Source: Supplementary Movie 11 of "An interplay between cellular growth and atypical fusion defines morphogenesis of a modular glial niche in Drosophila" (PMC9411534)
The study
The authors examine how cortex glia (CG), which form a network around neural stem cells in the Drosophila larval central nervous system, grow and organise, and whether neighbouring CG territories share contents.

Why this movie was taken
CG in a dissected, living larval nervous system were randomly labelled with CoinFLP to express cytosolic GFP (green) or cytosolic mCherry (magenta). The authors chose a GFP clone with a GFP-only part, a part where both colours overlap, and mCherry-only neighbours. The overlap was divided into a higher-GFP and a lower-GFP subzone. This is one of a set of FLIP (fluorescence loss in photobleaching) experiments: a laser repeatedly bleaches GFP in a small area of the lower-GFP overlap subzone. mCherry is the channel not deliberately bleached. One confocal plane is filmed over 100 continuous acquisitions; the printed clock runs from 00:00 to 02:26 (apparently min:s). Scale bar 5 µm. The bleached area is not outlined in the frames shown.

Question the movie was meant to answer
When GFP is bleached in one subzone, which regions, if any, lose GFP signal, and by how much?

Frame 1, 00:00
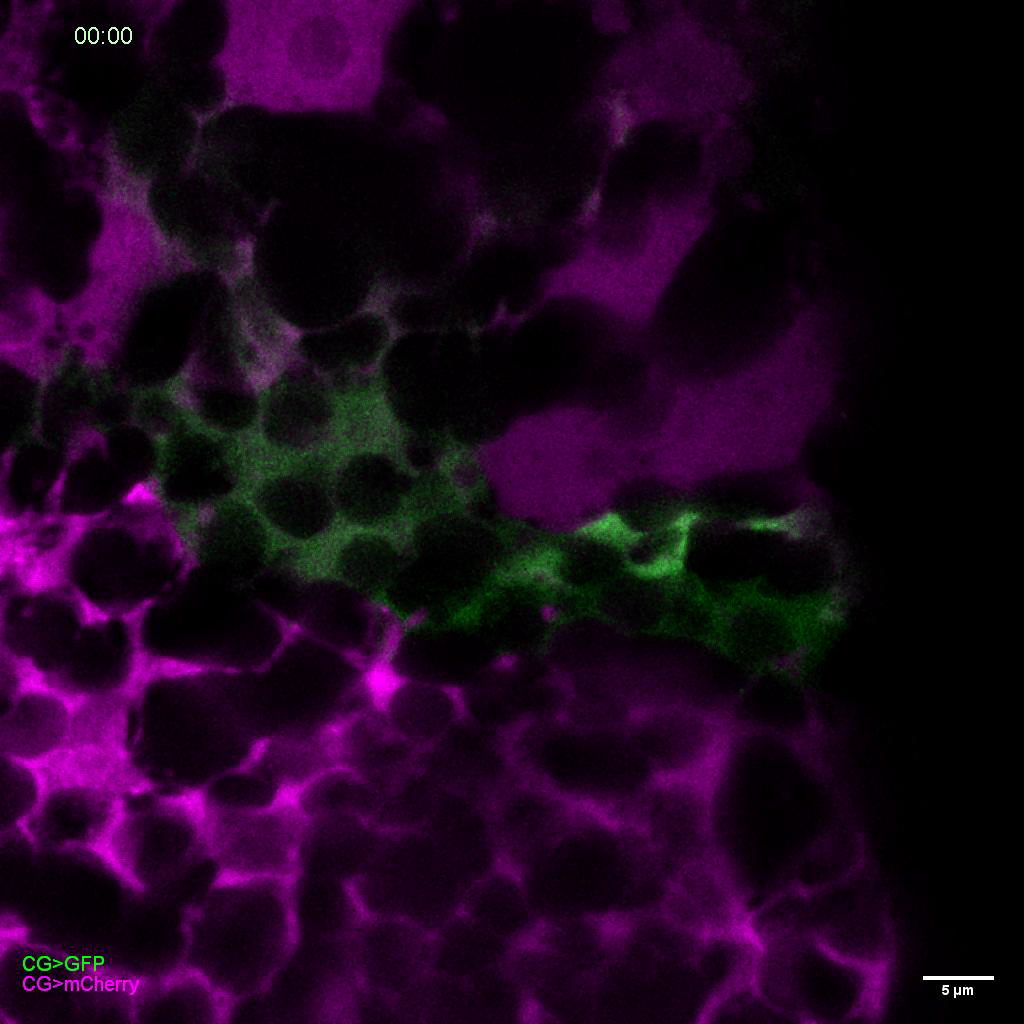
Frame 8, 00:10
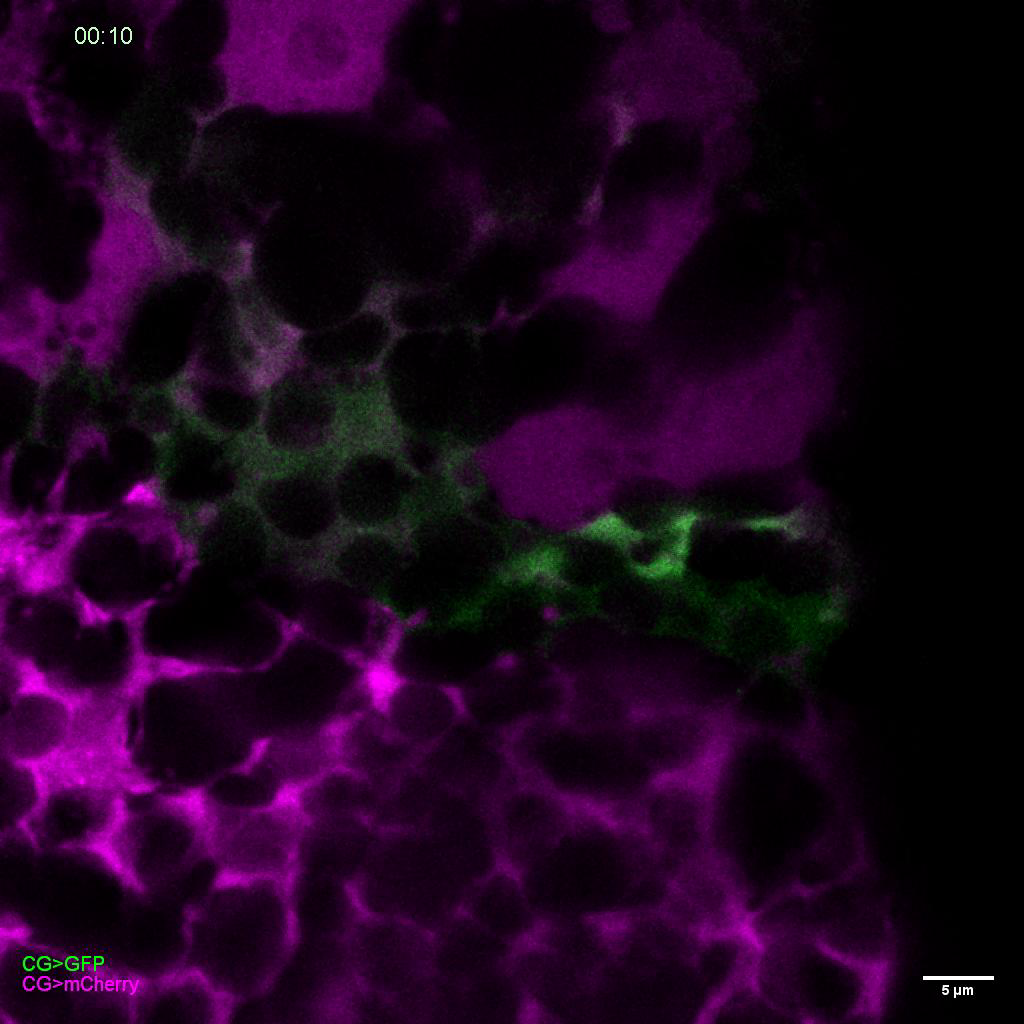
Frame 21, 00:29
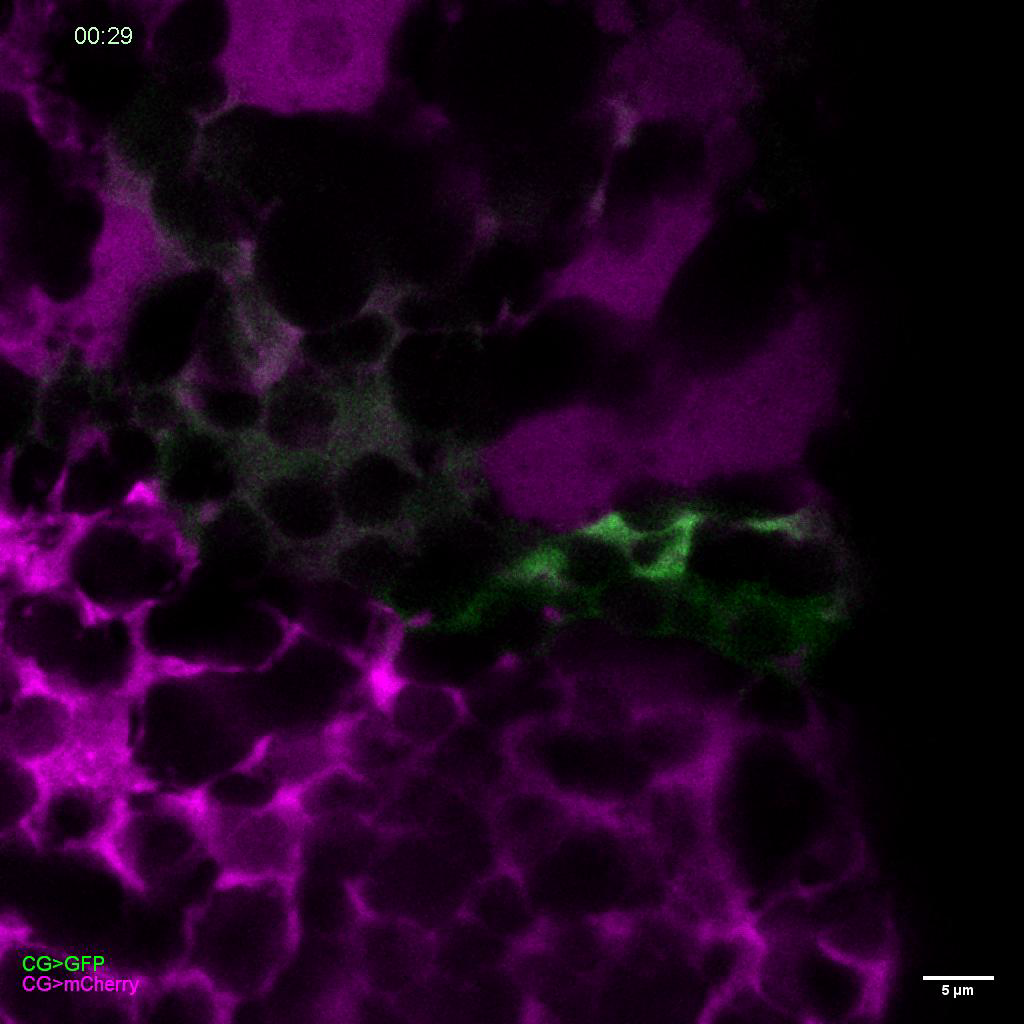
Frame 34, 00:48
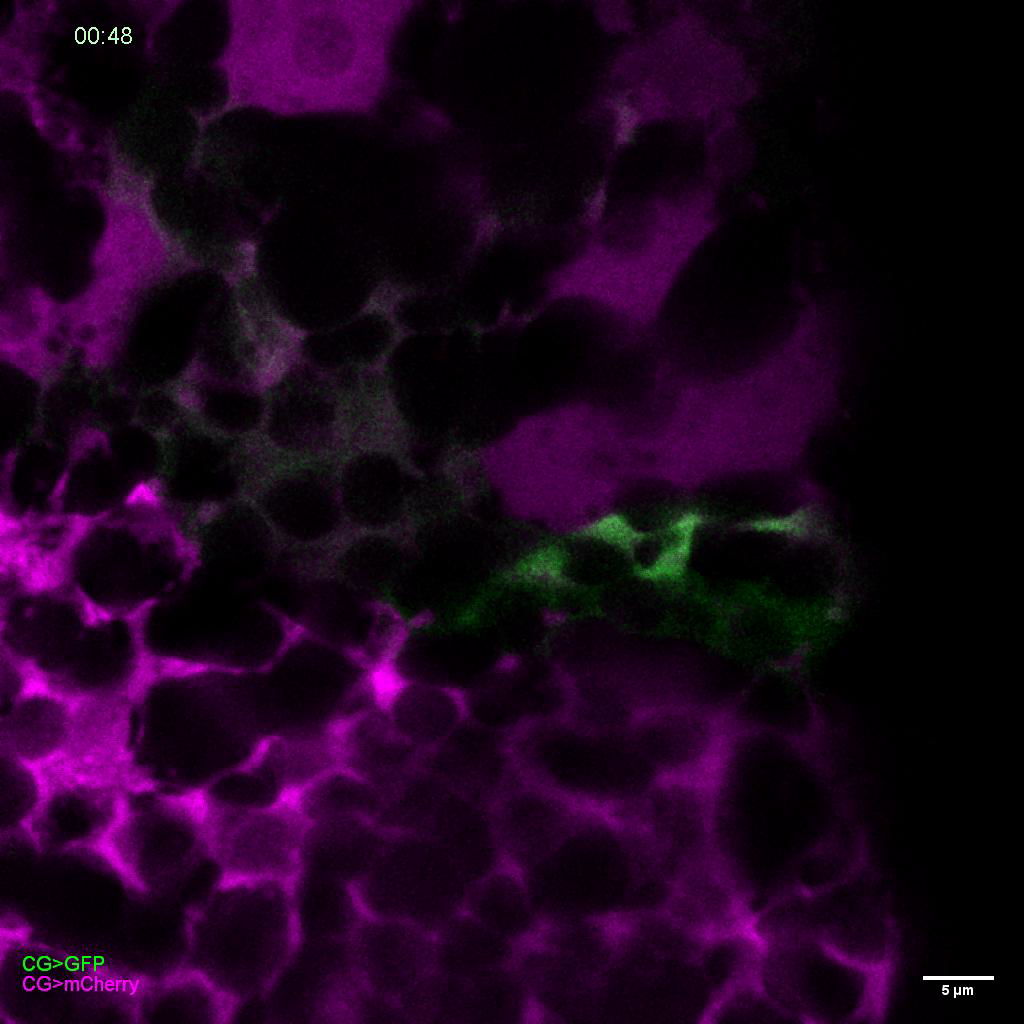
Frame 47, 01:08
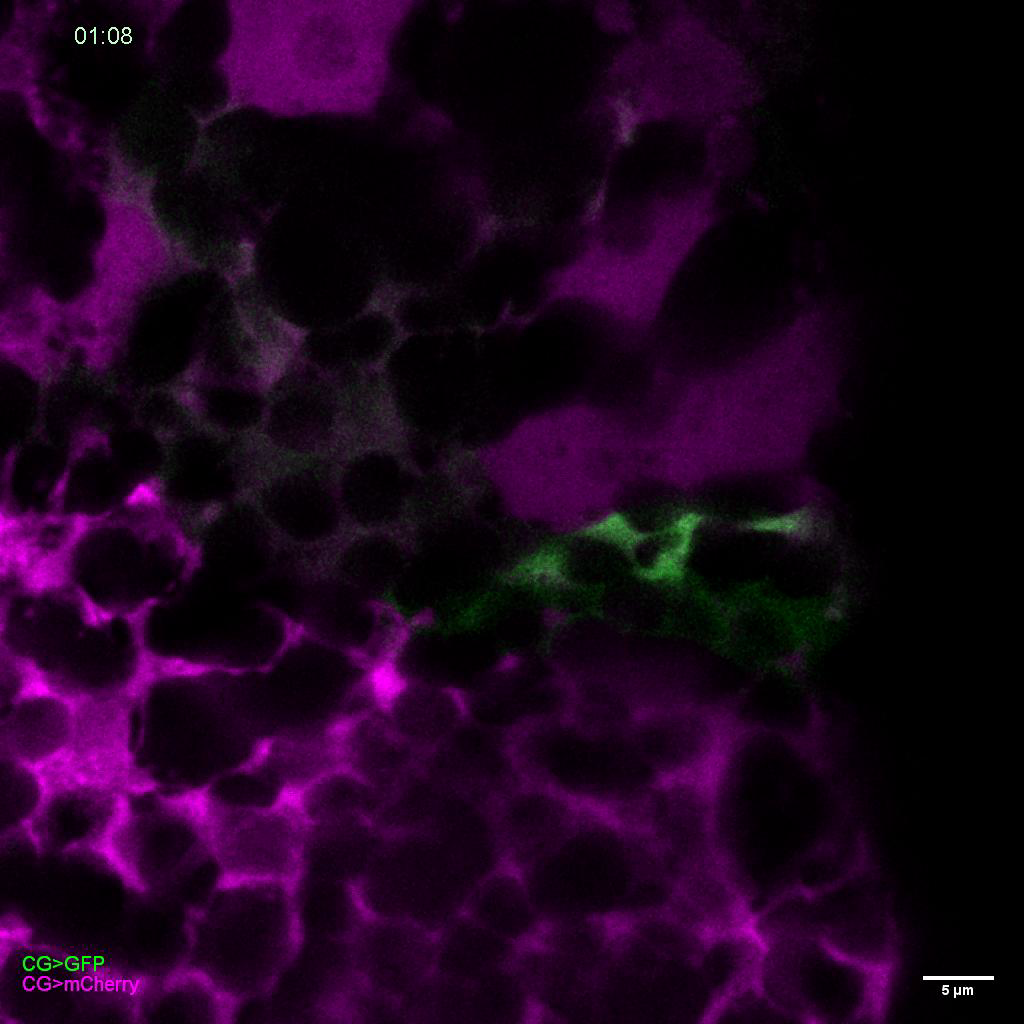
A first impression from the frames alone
Two territories that both carry GFP and mCherry do not freely exchange GFP now. Seen: the mesh loses most of its GFP (about 85% of displayed brightness by the notes), out to fine processes on its far side, while the bright processes keep nearly nine tenths although they lie nearer the presumed laser site. Loss stops within about a micrometre of their edge. Known: free cytosolic GFP crosses open cytoplasm of this length in seconds to tens of seconds. Inference: sharing both reporters does not imply present cytoplasmic continuity. Exchange may have been transient, the connection may have closed, or polyploid glia may have recombined separately without fusion.

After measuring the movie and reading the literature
Two doubly coloured glial territories are sealed off
In one patch of glia filmed in one fly larva, bleaching green protein empties one two-coloured territory but barely dims its two-coloured neighbour, so carrying both colours does not mean the two still share contents freely; the authors reported this themselves.

Cortex glia wrap fly neural stem cells in a continuous-looking net. In this clone two adjoining territories carry both GFP and mCherry; the question is whether they still share cytoplasm.

First, the limits. This is one border in one clone of one specimen, filmed in one plane. No 3D, membrane-marker, electron-microscopy or longer bleaching test could be run, and GFP was never bleached in the bright processes.

Within those limits the observation holds. After drift correction the mesh ends at 0.14-0.16 of its GFP, and the bright processes at 0.84. Its far-west processes also reach 0.16, so distance alone does not protect the bright processes. Unbleached mCherry keeps 0.97-0.98 and sampled bright spots are unsaturated. Where GFP was not bleached, the bright processes ended at 0.97 and 0.82, so their loss here needs no leak.

Three of three bleaches across this border agree. Bleaching mCherry in the bright processes left the mesh at 0.97; bleaching mCherry in the mesh left the bright processes at 0.85. The restriction therefore applies both ways and to both proteins.

Some measurements go the other way. Six boxes along the bright processes range from 0.60 to 0.96, lowest beside the mesh, and the same edge falls to about 0.5 in mCherry in movie 10. Control channels fluctuate strongly there too. A small edge leak is possible.

The restriction is seen. A closed membrane as its cause, and earlier fusion followed by closure, are inferred. Separate recombination as the origin of the double colour cannot be judged from the movie.

None of this is new. The paper reports 64% loss against 9%, names a diffusion barrier and proposes temporary fusion (Fig. 6, Supp. Figs 6 and 7). Its 64% is lower than my 84% partly because its zone appears to include a northern strip that keeps about 0.6.

The first reader needs three corrections: only the tip of the bright processes is nearer the bleach box; the dim GFP-only band is not spared (0.58-0.62); and loss within the mesh territory is uneven.

Two leads go beyond the paper, both weak. The strip may be a further compartment, but its step does not pass a random-pair test in its own movie, and the mCherry support is modest. The GFP-only band drops within a few frames, faster than the intervening mesh, which sits awkwardly with simple spread through it; but the drop is graded with distance from the box, so I no longer attribute it to reversible dimming.

Verdict: real, correctly read, and already the paper's own conclusion.

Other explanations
(a) Limited time or distance, no barrier, about 5%. Against: far-west processes, about 19 um from the box, reach 0.16. 
(b) Display, saturation, drift or focus artefact, about 3%. Against: checks. For: unbleached channels vary locally by tens of percent. 
(c) Immobile GFP in H, about 2%. Against: bleaching GFP next door in movie 8 cost H about 45%, though direct off-target bleaching could contribute; mCherry in H empties when bleached locally. 
(d) Separate recombination in polyploid or multinucleate glia, without fusion. A question of history, not of the present barrier; the authors argue early induction makes it unlikely. The movie cannot decide.

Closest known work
PMC9411534 (opened; source and nearest): same experiment, same barrier, same reading. Nothing in the finding remains new. 
PMC7655102 (opened, passages): fly rectal papillae become one shared cytoplasm; multicolour labelling too, but complete sharing in another tissue. 
PMC10635556 (opened by keyword): same niche, adhesion; no result on this barrier found. 
PMC4169462 (opened, passages): GFP photoswitching distorts bleaching measurements on a scale of seconds, with biphasic decay; relevant to the early GFP-only drop. 
PMC4870996, PMC3721248 (abstracts only): transient membrane fusion with protein transfer in trypanosomes and Myxococcus.

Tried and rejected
Withdrawn from my first draft: that the GFP-only loss is mainly reversible GFP dimming rather than connection. For it: by frame 3 the band is at 0.65-0.86 while mesh is at 0.91-0.95, and smaller early drops (0.86-0.96 by frame 3) occur with no GFP bleaching. Against it: the drop is larger in movie 11 and graded with distance from the box, 0.65 in the west to 0.86 in the east; and H, partly bleached in movie 8, shows no early drop in movie 9 (1.0). A route through another plane, direct stray bleaching and dimming all remain open. 
Also checked: duplicates, saturation, drift, focus. The first attempt at the extra tests returned no output and was rerun. Literature searches found no independent report of this barrier.

